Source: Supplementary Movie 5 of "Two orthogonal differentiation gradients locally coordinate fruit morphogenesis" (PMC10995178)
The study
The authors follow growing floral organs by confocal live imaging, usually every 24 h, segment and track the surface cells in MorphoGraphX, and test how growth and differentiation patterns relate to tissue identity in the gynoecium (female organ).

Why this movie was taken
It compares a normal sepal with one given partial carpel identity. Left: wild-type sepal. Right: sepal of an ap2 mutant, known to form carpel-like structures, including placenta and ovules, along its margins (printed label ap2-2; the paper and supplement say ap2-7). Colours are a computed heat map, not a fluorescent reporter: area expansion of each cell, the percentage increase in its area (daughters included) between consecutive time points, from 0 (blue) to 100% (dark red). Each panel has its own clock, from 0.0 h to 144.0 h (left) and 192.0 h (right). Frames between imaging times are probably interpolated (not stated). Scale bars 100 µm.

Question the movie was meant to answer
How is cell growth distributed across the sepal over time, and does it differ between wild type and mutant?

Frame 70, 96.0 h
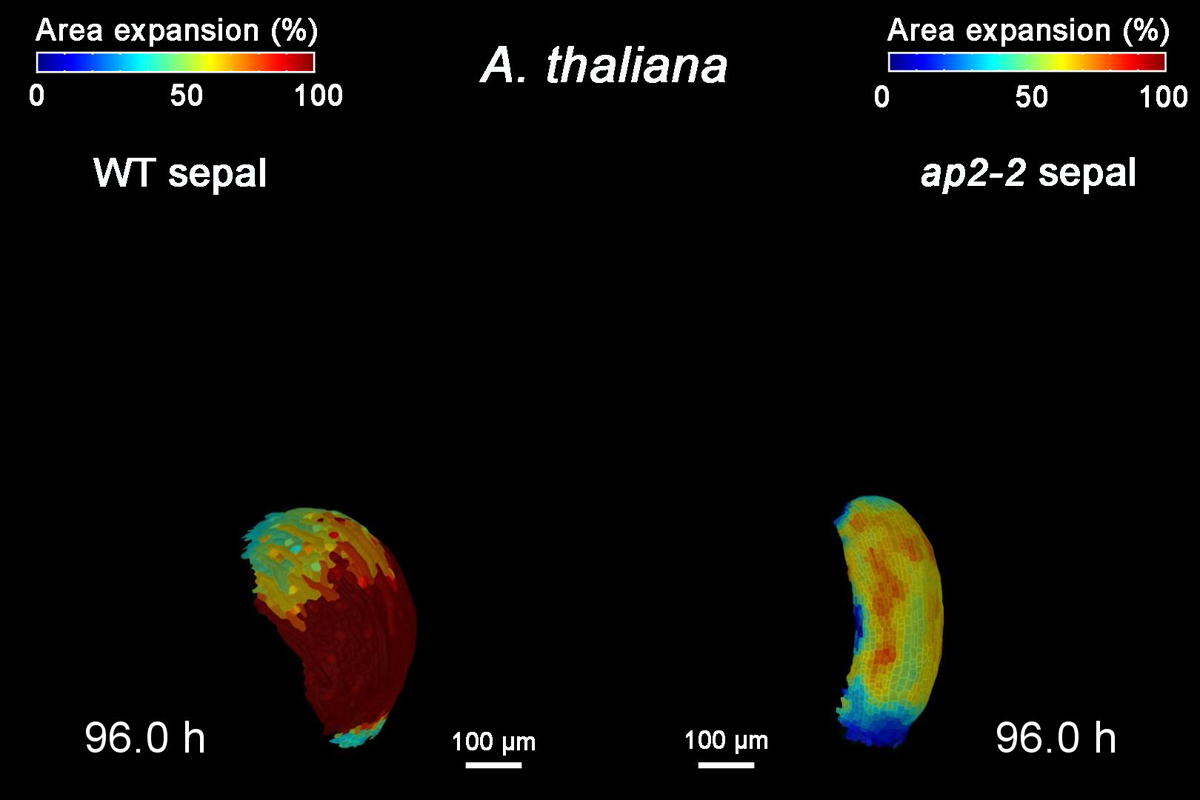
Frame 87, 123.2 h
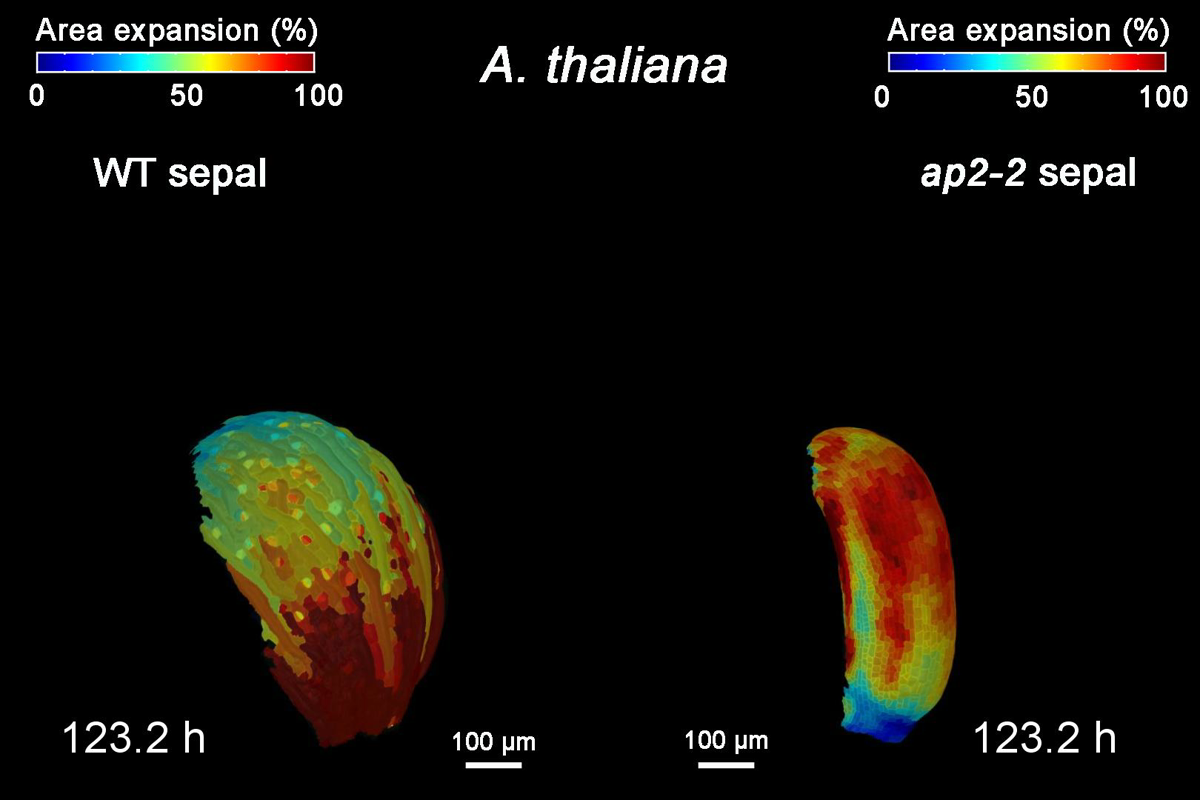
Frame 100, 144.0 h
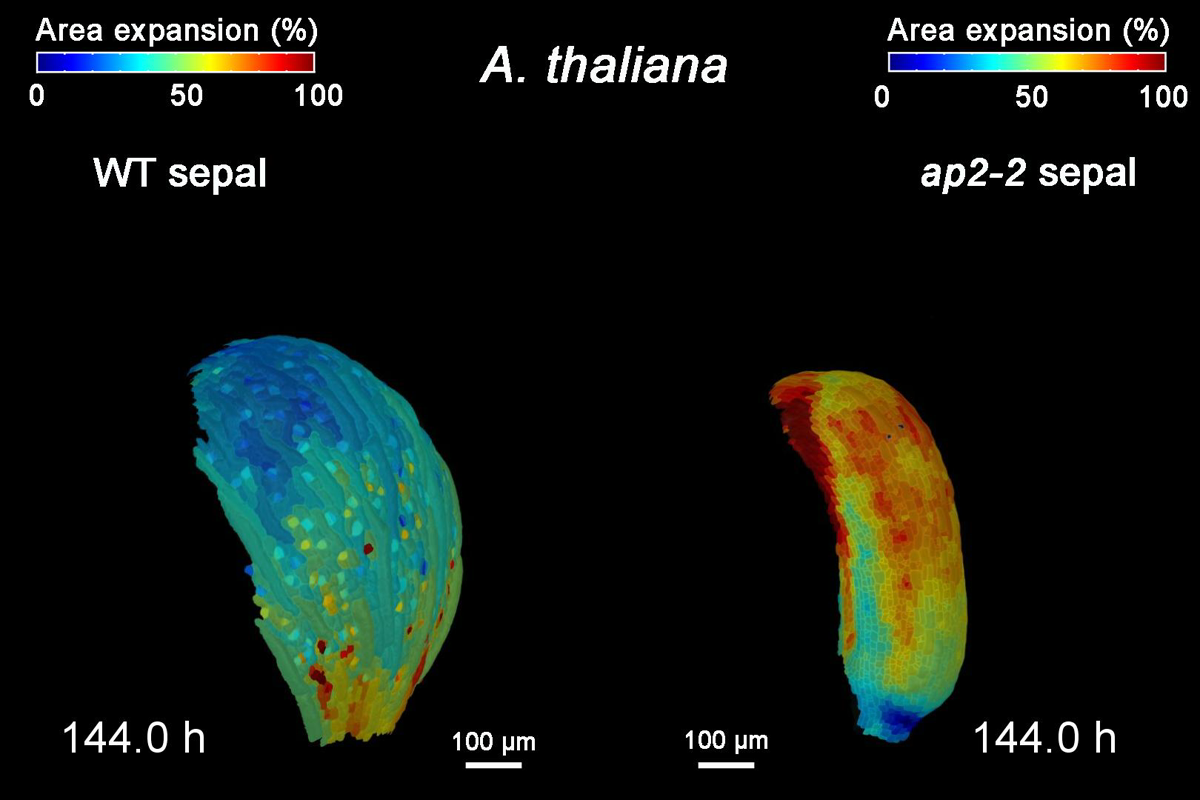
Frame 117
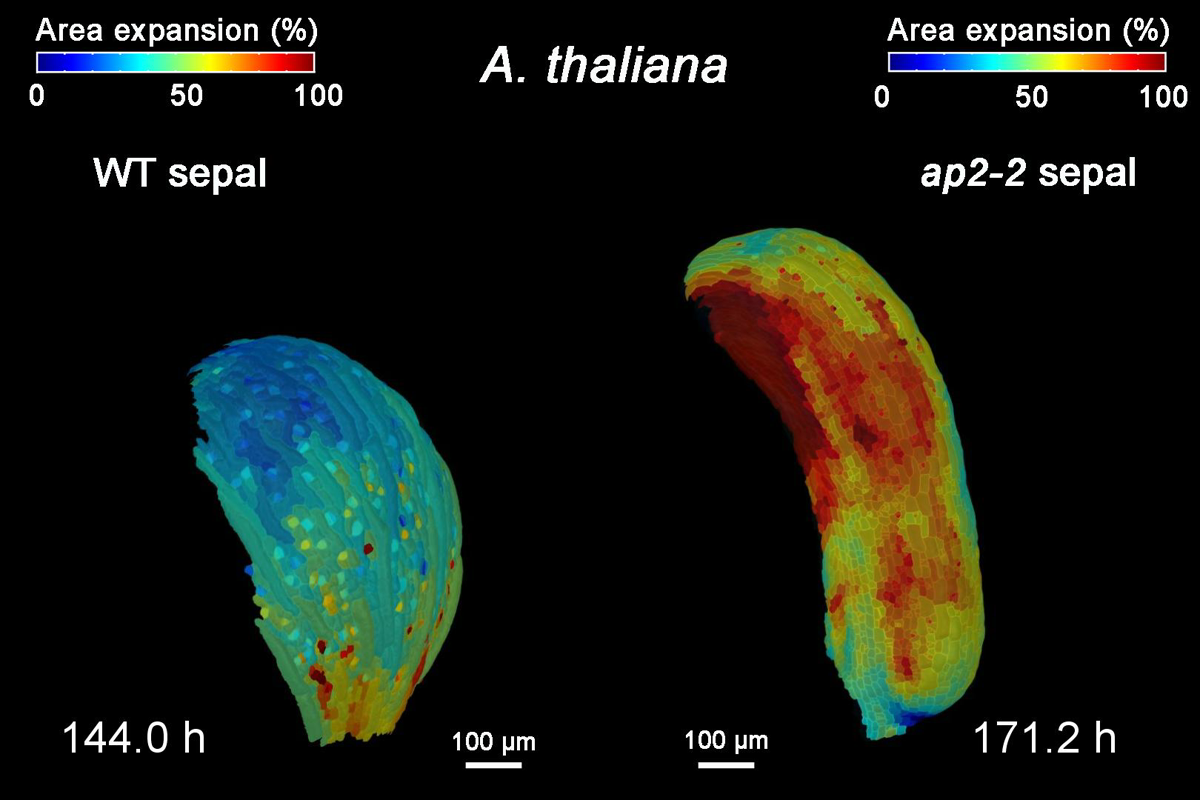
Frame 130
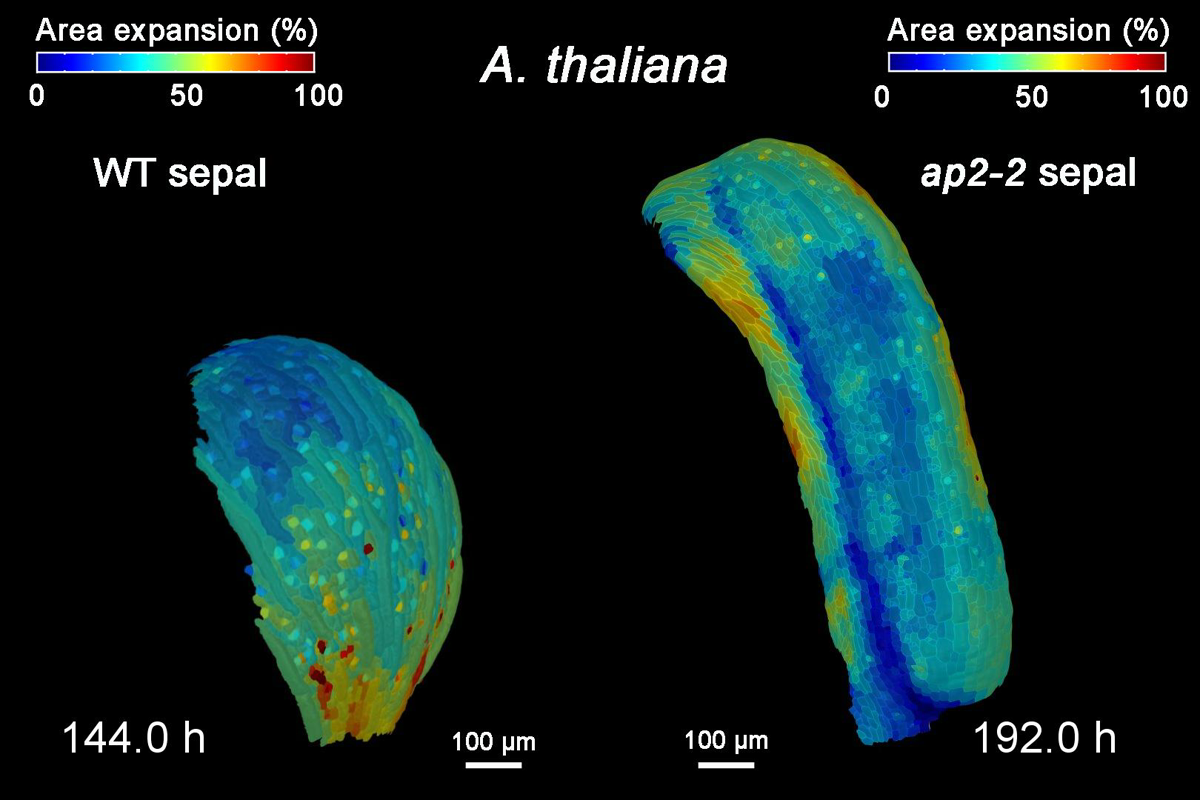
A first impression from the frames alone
The arrested file seems to arise from fast cells, not from the earlier slow strip beside the margin. Seen: at 168 h the upper blade has a moderately slow strip (about 60-65%) inside a margin band that at least doubles. During the blend to 192 h, the emerging arrested file overlaps fast tissue at the inner edge of that band. By 192 h the file is at about 10-25%, while the margin beyond it still grows at 50-70%. Inference: a line of cells may drop from near doubling to near arrest in one interval, as if a boundary identity switched on where the two tissues meet. The earlier slow strip would then foreshadow the file only lower down. Blended frames cannot prove which cells are which.

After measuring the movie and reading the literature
Stalled cell line began as a slow strip
In one flower leaf turned partly into a carpel, a thin line of cells that nearly stops growing on the last day had sped up the day before in its upper part, but most of it lay in the slow strip beside the margin one interval before that.

Two tests that would decide this could not be run: lineage files and boundary markers are not in the movie. One cross-check came out against the method: local growth from the morph does not follow the colours. The trace rests on registered outlines and colours in one organ.

In the ap2 sepal, a line of nearly arrested cells separates a growing margin from the blade at 192 h. The first reader proposed that it arose from fast cells, not from the earlier slow strip, perhaps as a boundary identity switched on.

The near step supports the reader in the upper half. The blended frames are a linear mix of two registered maps. On the 168 h map, 18 of 35 file regions, and 15 of 21 in the upper half, grew by 75% or more; all are below 22% at 192 h. The 168 h slow strip lies a median 10 pixels further into the blade. Map averaging or a small misplacement could exaggerate this.

The next step speaks against the wider claim. On the 144 h map none of the 35 regions reached 75%, and 33 of 35 were slower than both margin and blade; so were 34 of 36 sampled rows. Lines drawn 16 pixels or more into the blade gave 0-1 of 36. The slow trough was wide, about 23 pixels, so the file is one part of it. Earlier the evidence weakens: 26 of 35 at 120 h and 6 of 35 at 96 h. The simplest reading is that the strip was present at 144 h, rose with the organ-wide surge at 144-168 h, and then fell further than its neighbours. Margin and blade also slowed strongly.

The wild-type gynoecium gives a partial parallel. In Movie 1 two slow files flank the replum at 264 h. In the ovary, 0 of 210 rows were fast from 168 h on, and all were slower than the valve; but at 168 h the files were mostly indistinguishable from the slow replum. At the valve shoulder 14 of 40 rows were fast at 168 h, 4 at 192 h and 0 at 216 h, so slowing there is more gradual than in ap2. Valve-margin-like identity in ap2 is therefore an inference from position.

The authors print these maps (Fig. 5e), a low-mediolateral strip (Supplementary Fig. 7d) and the wild-type files (Fig. 1a). The passages read discuss neither the ap2 strip nor its file. What is left as new is a backward trace in a single organ. Following the file cells back to 96 h in the deposited meshes named in the paper would settle it.

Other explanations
1. Fast cells switch on a boundary identity at 168-192 h (about 15%). For: 18 of 35 regions, 15 of 21 in the upper half, fall from >=75% to <22% in one interval. Against: 0 of those 21 were >=75% at 144 h and 33 of all 35 were already slower than both sides. A transient slow phase followed by a later, separate switch is not excluded.
2. Misplacement, or averaging of the map, makes the file look fast at 168 h (about 15%). For: the file sits on a steep edge; shifting the trace 4-6 px blade-ward cuts rows >=75% from 69% to 39-28%, while shifting it margin-ward raises them to 75-78%; Fig. 5 calls its maps averaged, so a file cell may take up its neighbours' high value. Against: zero-shift optimum. This would weaken the reader's observation, not the 144 h slow strip.
3. Segmentation or oblique-view error at the curved margin (about 5%). For: the margin curves away. Against: continuous file, printed also in Fig. 5e.

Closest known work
PMC10995178 (opened; source): nearest. Same ap2 maps printed, and the wild-type replum described as slow from 4-5 DAI. Left as new: the backward trace of the ap2 file through its fast 168 h phase into the 144 h slow strip, in one organ.
PMC3486860 (opened, passages): the valve margin is a few rows of small cells between valve and replum. Same kind of border; differs in giving gene control, no growth history and no ap2 sepals in the passages read.
PMC11757149 (opened, passages): Capsella fruit growth maps next to the replum; no arrested file in the passages read.
Search results only, not opened: PMC5650620 and PMC11723901 (SHP2 at the valve margin), PMC5047655 and PMC12277207 (fruit and gynoecium growth).

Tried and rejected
Dense flow over frames 85-130 in one run returned nothing (no file found); redone in parts. Growth from the morph Jacobian: rank correlation with colour near zero; medians 37 vs 33, 83 vs 74, 48 vs 67, not used. Longitudinal/transverse split of morph strain: no distinct low-transverse file in my measurement, which does not support the Supplementary Fig. 7d link and is distorted by the curved edge. Direct overlay of frame 115 on 130 by eye: ambiguous, replaced by unmixing. Scale-bar length not recovered, so distances are in pixels. My earlier wording that the strip is clear two days earlier was too strong: 26 of 35 regions at 120 h, 6 of 35 at 96 h. The earlier wild-type parallel was also too strong: at 168 h the future files are mostly not distinct from the slow replum (slower than both sides in 18 of 80 and 9 of 130 ovary rows). Seven literature searches found no report of this file in ap2 sepals.

